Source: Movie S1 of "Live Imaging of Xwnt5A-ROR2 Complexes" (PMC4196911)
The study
The authors fuse the secreted signalling protein Xenopus Wnt5A to EGFP, test whether the fusion works in cultured cells and embryos, and use microscopy to study it and its co-receptor ROR2 in living tissue.

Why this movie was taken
It is part of the basic description of the tagged ligand without added ROR2. mRNAs for Xwnt5A-EGFP (150 pg; green, the ligand) and Gap43-mCherry (125 pg; red, a membrane-anchored marker used as lineage tracer) were co-injected into the two dorsal blastomeres of eight-cell Xenopus embryos. Dorsal marginal zones, a tissue that requires Wnt5A, were explanted at stage 10.25 and imaged at stage 10.5, the onset of gastrulation, by spinning disc microscopy at room temperature. No Wnt5A knock-down is used here. Single panel, both colours merged; optical sections 0.5 µm apart, every 20 s for 2 min (7 frames, clock at top left). The length of the scale bar is not stated.

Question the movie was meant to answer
Where is Xwnt5A-EGFP in the cells of the explant, how is it distributed, and does this change over time?

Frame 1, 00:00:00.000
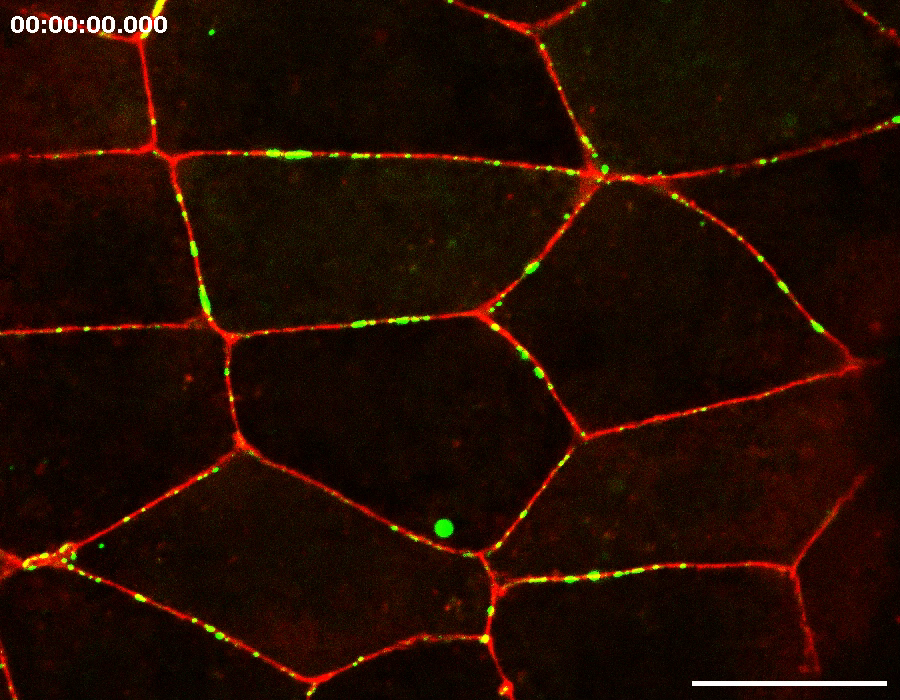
The dorsal marginal zone contains the tissue that will move inward and narrow and lengthen along the body axis during gastrulation. In Xenopus these movements require Wnt5A, which signals largely without β-catenin, through receptors including Frizzleds and ROR2. Cells normally lipid-modify Wnt5A in the ER, and Wntless carries it to the surface. There, its lipid and its affinity for receptors and heparan sulphate proteoglycans tend to keep it close to membranes. Here the cells make Xwnt5A-EGFP from injected mRNA with no added ROR2, so any partners are endogenous, and the two minutes ask where the ligand sits and whether it stays there.

At gastrulation onset, the cells form a closely packed polygonal sheet, outlined continuously by Gap43-mCherry. Xwnt5A-EGFP instead concentrates mainly in discrete puncta and short elongated patches along these contacts, so most of it is clustered rather than spread evenly through the membrane. The amount differs between contacts: some carry rows of clusters, others have few, and one at the upper edge is covered by an almost unbroken strip, perhaps reflecting uneven expression or local binding sites. Cell interiors hold only faint haze and sparse spots, plus one large bright sphere of unknown identity. Two apposed membranes merge optically into one line, so secreted, membrane-bound ligand is likely, but vesicles just beneath the surface remain possible.

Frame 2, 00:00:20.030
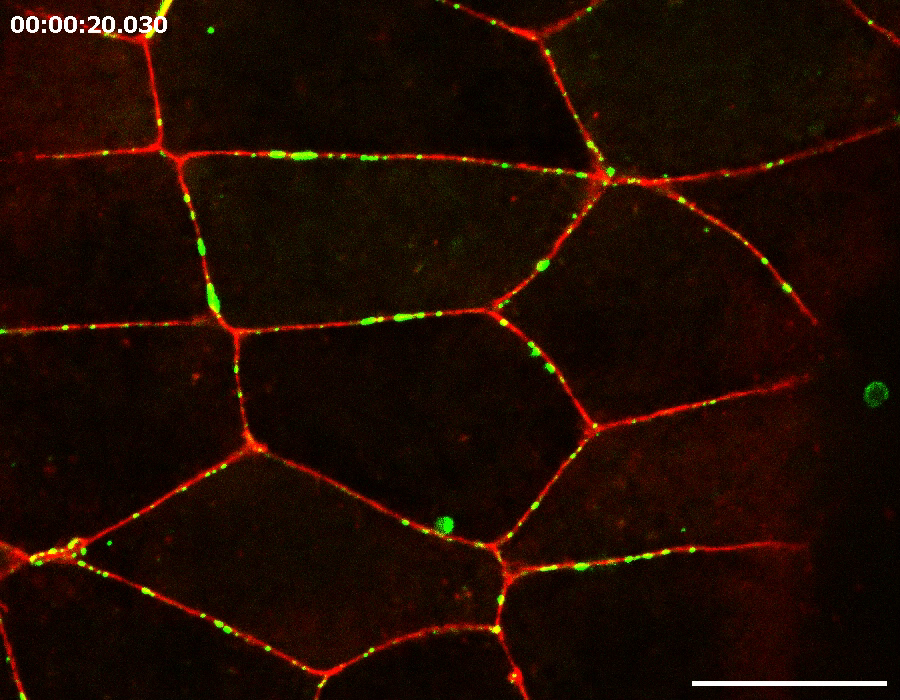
Over these 20 seconds, the explant shifts and its right half deforms, while most Xwnt5A-EGFP stays anchored at the contacts. The left-hand cells slide almost as one, but the lower right contacts move upward as the upper right vertex moves slightly down, so the cells between them look about 3% shorter. Tilting, mechanical settling or a section through a different height could do this; active contraction is possible but less likely, because the edge also leaves focus. The larger patches travel with their own Gap43-mCherry contacts, keeping nearly the same order and spacing. Such stability would fit ligand held by its lipid, receptors or proteoglycans, perhaps within assemblies shared by neighbouring cells, though the movie does not identify the partner.

Not every cluster is equally steady: in the row on the lower right contact, the brightest one fades to a faint smear while its neighbours remain. It could have dispersed, been internalised or left the optical section. Contacts at the right margin also disappear, most likely because the curved explant moved out of focus, not because the junctions broke.

The large sphere barely moves while the adjacent contact shifts up to it, so it may lie on or outside the cells. A ring-like sphere now appears beyond the visible contacts; its identity is also unclear.

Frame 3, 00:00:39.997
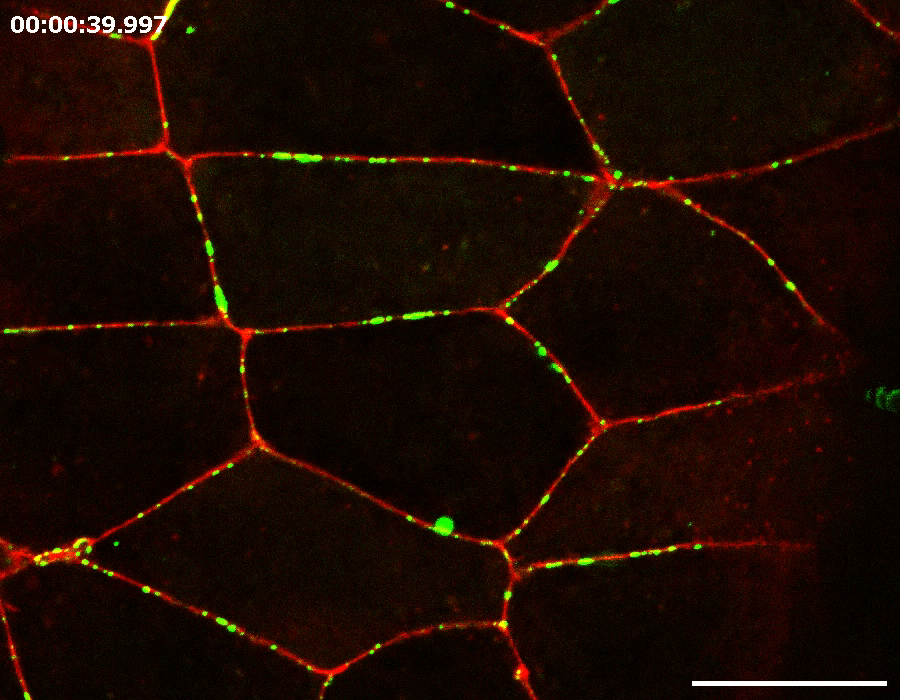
Most Xwnt5A-EGFP remains held at the cell contacts for a further 20 seconds, which strengthens the case for anchored ligand. The explant slides again by a small step, and the cells on its right shorten slightly further, to about 5% less than at the start. The elongated patches on the upper and central contacts move with their Gap43-mCherry membrane and keep their order. Free diffusion in the membrane should have blurred such patterns, so lipid insertion or binding partners probably restrain the ligand.

Some clusters nevertheless change within the membrane. On the contact running down from the lower left junction, an elongated cluster separates into a large and a small spot. On the left-hand contact, a small punctum appears just below the middle patch, as if it had left it or come into focus. One of the paired clusters on the central cell's right-hand contact dims, through dispersal, uptake or a focus change.

A free spot near the upper left vertex moves about an eighth of the scale bar toward the vertex, against the tissue's drift; it is probably a mobile vesicle or extracellular particle, if it is the same spot.

The large sphere stays put while the contact slides beneath it, and the ring-like sphere breaks into repeated arcs, as if moving during acquisition; both are probably not fixed to the sheet. Right-hand contacts partly reappear, supporting a focus change rather than junction loss.

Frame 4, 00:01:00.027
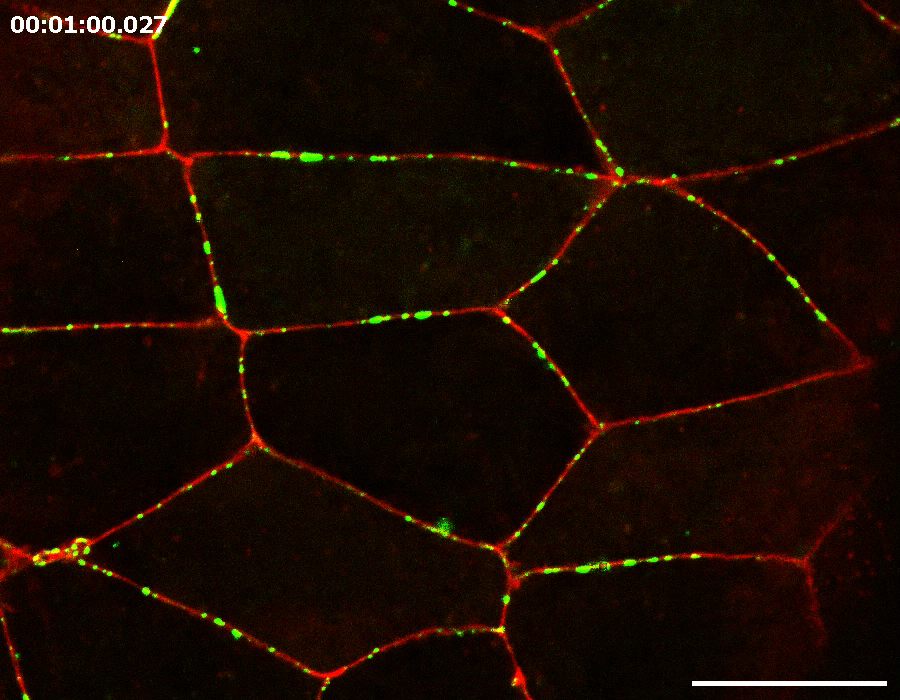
The cells keep their contacts, and most Xwnt5A-EGFP is still held on them at one minute. Gap43-mCherry now traces the right-hand contacts to their vertices, clusters reappear on the upper one, and about half of the apparent shortening on that side is reversed, supporting a change in tilt or focus. Because the plane has changed, small differences in cluster shape or brightness cannot be read simply as ligand gain or loss. Even so, the row on the lower right contact keeps its order as the contact shifts.

On the contact running up from the central cell's upper right vertex, the one large cluster is replaced by a small spot near its old place and a longer patch nearer the vertex. The cluster may have split and partly slid along the membrane, or this plane may cut different clusters. On the left-hand contact, the small punctum lies slightly farther from the middle patch while the neighbours on either side hold their places, which suggests movement along the membrane.

A small mobile fraction off the contacts is also convincing: the spot near the upper left vertex moves farther into the cell's area while the vertex stays still, as a vesicle or loose particle might. The large sphere dims, and a broken ring appears near where the bright cluster faded earlier, so that cluster may have been a moving particle rather than dispersing ligand.

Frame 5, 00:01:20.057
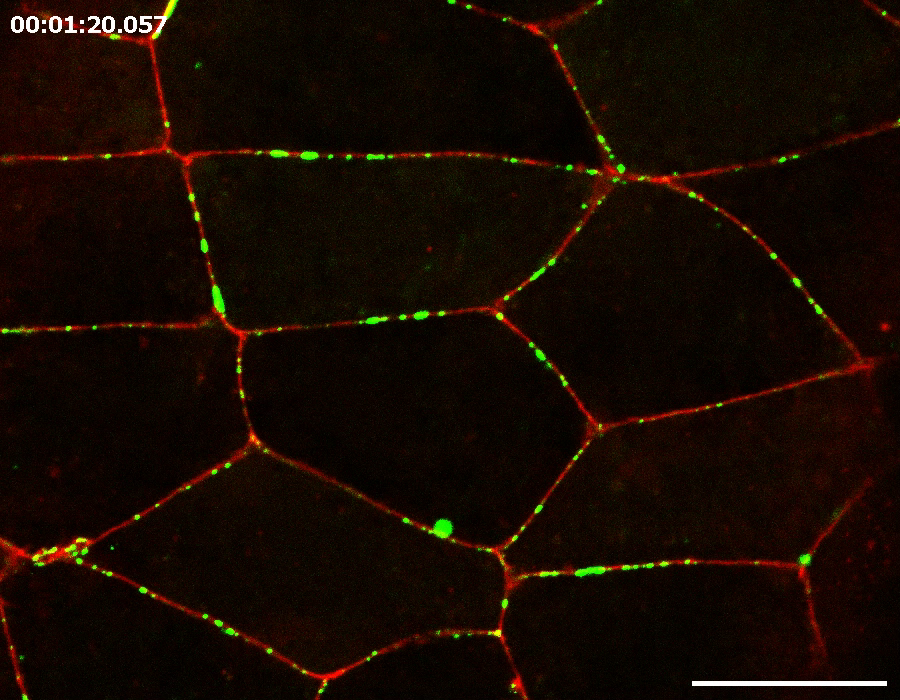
Most Xwnt5A-EGFP stays held at the contacts, and recovered signals argue that several earlier losses were not ligand loss. On the lower right contact, the neighbouring patch now runs into the place where the brightest cluster had faded and the broken ring then appeared, forming one bright elongated patch in a row otherwise much the same. Dispersal or degradation of that cluster is therefore unlikely; it more probably left the optical section and returned, or a mobile particle has settled there. The large sphere also brightens again at nearly the same position, so its dimming was probably a focus or motion effect. The right-hand cells are back to within 1% of their starting length.

A bright spot now sits at the lower right three-cell vertex, where there was only faint haze. Gap43-mCherry was already sharp there at 0:00 without the spot, so focus on the membrane alone does not explain it: the section may cut a different depth of the contact, or a particle may have arrived. Local secretion of so much ligand within 20 seconds seems less likely.

The free spot in the cell above the upper contact drifts parallel to that cell's left-hand edge, keeps its distance from the vertex, and dims, consistent with a small mobile fraction.

Gap43-mCherry has dimmed by about 30% along the contacts since the start, probably by bleaching, while total cluster signal has held within about 5%; a greener-looking contact is therefore not ligand gain.

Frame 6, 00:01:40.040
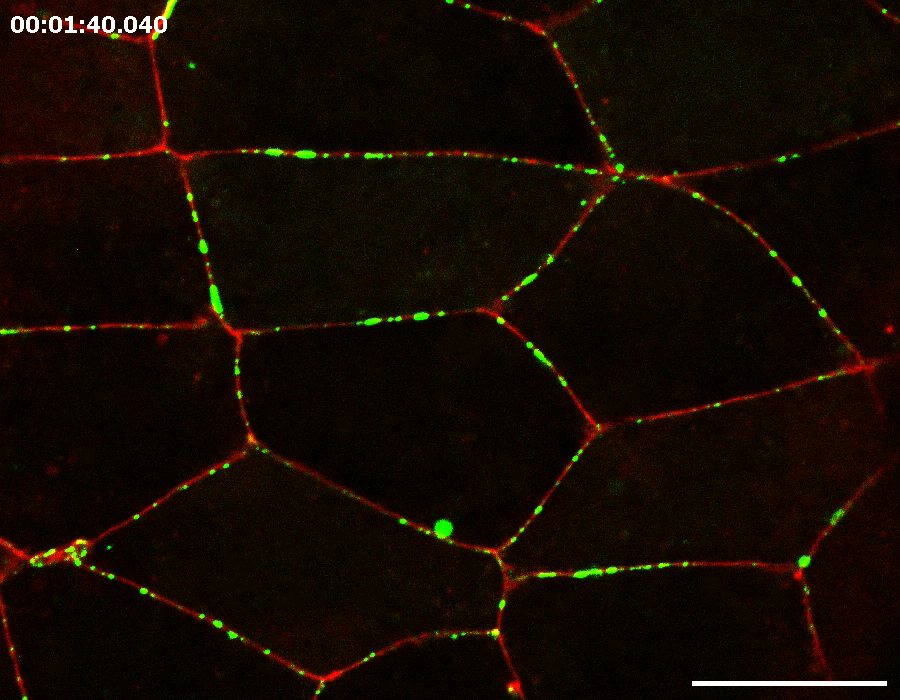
Most Xwnt5A-EGFP keeps its place on the membrane at 1:40, but a few clusters shift along it. On the contact above the central cell's upper right vertex, the small spot and the elongated patch draw farther apart. On the central cell's right-hand contact, the weakening cluster joins its brighter neighbour in one elongated patch. These changes occur with the neighbouring membrane hardly moving, so cluster sliding or fusion is plausible, although two clusters may only merge optically. By contrast, the larger clusters on the left-hand contact hold their order and spacing while the small punctum between them continues slowly away from the middle patch. At the broad lower left junction, clusters stay arranged around the edges of a widened membrane zone, where contacts may fold or separate. That fits ligand held on individual cell surfaces, though vesicles just beneath them remain possible.

The bright spot at the lower right vertex persists, while new clusters appear on the contacts leading from it and on those reaching the right-hand vertex. So many sites gaining ligand together favours a section through a different depth over separate particle arrivals or local secretion.

The free spot in the cell above the upper contact brightens and moves slightly back toward the contact, so its course is not steady outward transport; it probably wanders. Another spot, just off the lower left junction, stays close to its place beside the junction, so off-contact signal is not necessarily mobile.

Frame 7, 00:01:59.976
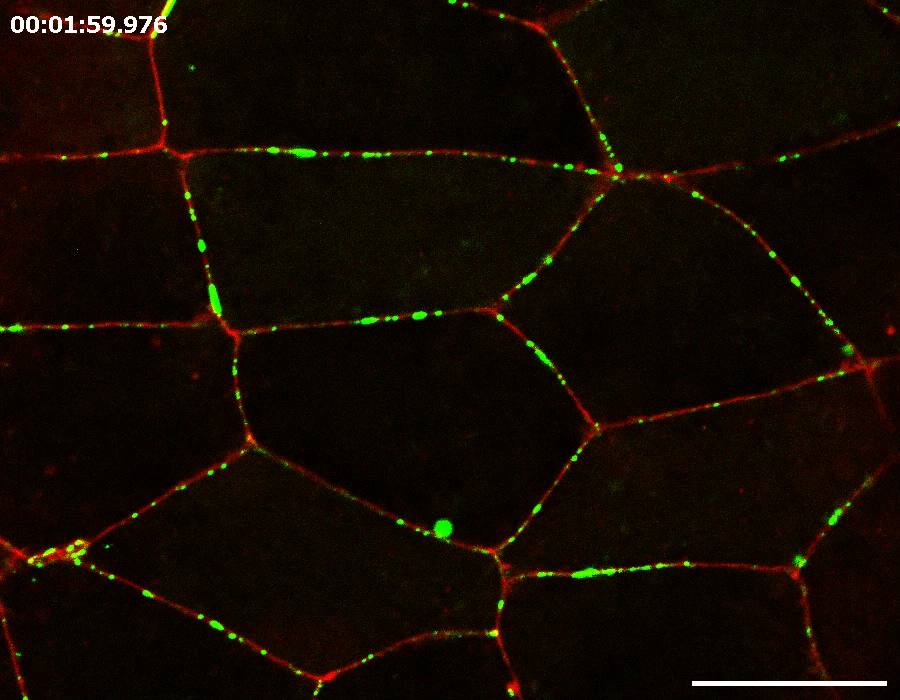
Xwnt5A-EGFP ends the two minutes as it began, clustered along cell contacts and mostly held there. As the sheet slides slightly again, the rows on the left-hand contacts move with Gap43-mCherry in the same order, while the small punctum on one of them moves a little farther from the middle patch toward its lower neighbour. On the contact below the lower left junction, the large and small spots that had separated lie together again as one elongated cluster. On the lower right contact, the long patch joins the next cluster in the row. On the upper contact, one of two neighbouring patches looks smaller and the other longer. Ligand clusters could be sliding, splitting and rejoining within the membrane, but a slight focus change could mimic some of this.

The spot at the lower right vertex now dims and blurs although the Gap43-mCherry contacts around it remain visible, so it may be a loose particle or vesicle, or a structure lying partly out of the section. A diffuse spot beside the right-hand vertex brightens from the faint haze that was there 20 seconds before, which favours coming into focus over sudden arrival. The free spot in the cell above the upper contact dims but barely moves.

Endogenous partners, lipid anchoring or both could hold these clusters without added ROR2. Stable clusters do not mean immobile molecules, however: in Xenopus gastrulae, tagged Wnt8 puncta persist for 30 minutes while bound molecules probably exchange with unbound ones [PMC8139832]. Photobleaching single clusters could test this for Wnt5A.

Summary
At gastrulation onset, dorsal marginal zone cells form a cohesive polygonal sheet and present Xwnt5A-EGFP mainly as puncta and patches along contacts marked continuously by Gap43-mCherry; one contact at the upper edge is covered almost continuously. Wnt5A is known to be lipid-modified and to bind receptors and proteoglycans. Such anchoring, without added ROR2, could explain why it stays clustered here, though the partner is not identified. In Xenopus, Wnt8 also accumulates as surface puncta, on clusters of heparan sulphate [PMC5719454].

From 0:00 to 0:40 the sheet slid slightly, and its right half appeared to shorten by about 5%. It partly slid back by 2:00, and the shortening had reversed by 1:20. Contacts at the explant's edge were lost by 0:20, partly returned at 0:40 and were traced again from 1:00, so they went out of focus rather than broke; tilt or a change of section height probably explains both effects. It also makes individual losses and gains of ligand signal ambiguous on that side. Most clusters travelled with their membrane in nearly the same order, but a minority moved along it, split or joined. One free spot near the upper left vertex wandered, fastest between 0:20 and 1:00. Another at the lower right vertex appeared at 1:20 and was dimmer at 2:00. No cell rearrangement, division or internalisation was clearly visible.

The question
Xwnt5A-EGFP lies mainly at the cell contacts, in discontinuous clusters that overlap the membrane marker; interiors hold only faint haze and sparse spots. Every frame shows this. The overall pattern does not change over two minutes: rows on the upper, left-hand and central contacts are recognisable throughout. Total cluster signal away from the explant's edge stayed within about 5%, while Gap43-mCherry on the contacts fell by nearly half, probably by bleaching. The growing dominance of ligand signal over the marker is therefore not ligand gain. The brightest clusters are saturated in the display, so changes inside them would be hidden.

Individual clusters are less static than the whole pattern: they shift, separate and join by small distances, up to about a tenth of the scale bar. The movie answers location and short-term stability clearly at the level of whole contacts, but only partly overall. It cannot separate secreted ligand from vesicles just beneath the membrane, assign clusters to one of two apposed cells, or reveal molecular exchange, slow changes or most single-spot fates.

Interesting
1. Clusters probably move within the membrane. On the left-hand contact a small punctum appears beside the middle patch at 0:40 and moves steadily away from it by 2:00, while the clusters on both sides stay put. Above the central cell's upper right vertex one cluster becomes two by 1:00, and their gap widens by 1:40. Paired clusters on the central cell's right-hand contact become one elongated patch by 1:40, and a cluster below the lower left junction separates at 0:40 and lies together again at 2:00. In the paper's longer recording at the same stage, neighbouring clusters also change spacing and join. Moderate confidence in movement for the left-hand punctum, low for true splitting or fusion, given focus changes; faster volumetric tracking and photobleaching of single clusters would test it.

2. Ligand lines the edges of the widened lower left junction throughout, suggesting clusters belong to individual cell surfaces rather than only to bridges between cells. Moderate confidence in the pattern, low in its cause. Mosaic expression beside unlabelled cells, with surface anti-GFP staining without permeabilisation, would show which cells hold ligand outside.

3. The large sphere stays almost fixed while the sheet slides beneath it, so it is probably not attached to the cells. It could be shed, ligand-rich material or autofluorescent debris. High confidence in its independent position, low in its identity. Uninjected explants, spectral imaging and washing would help distinguish these.

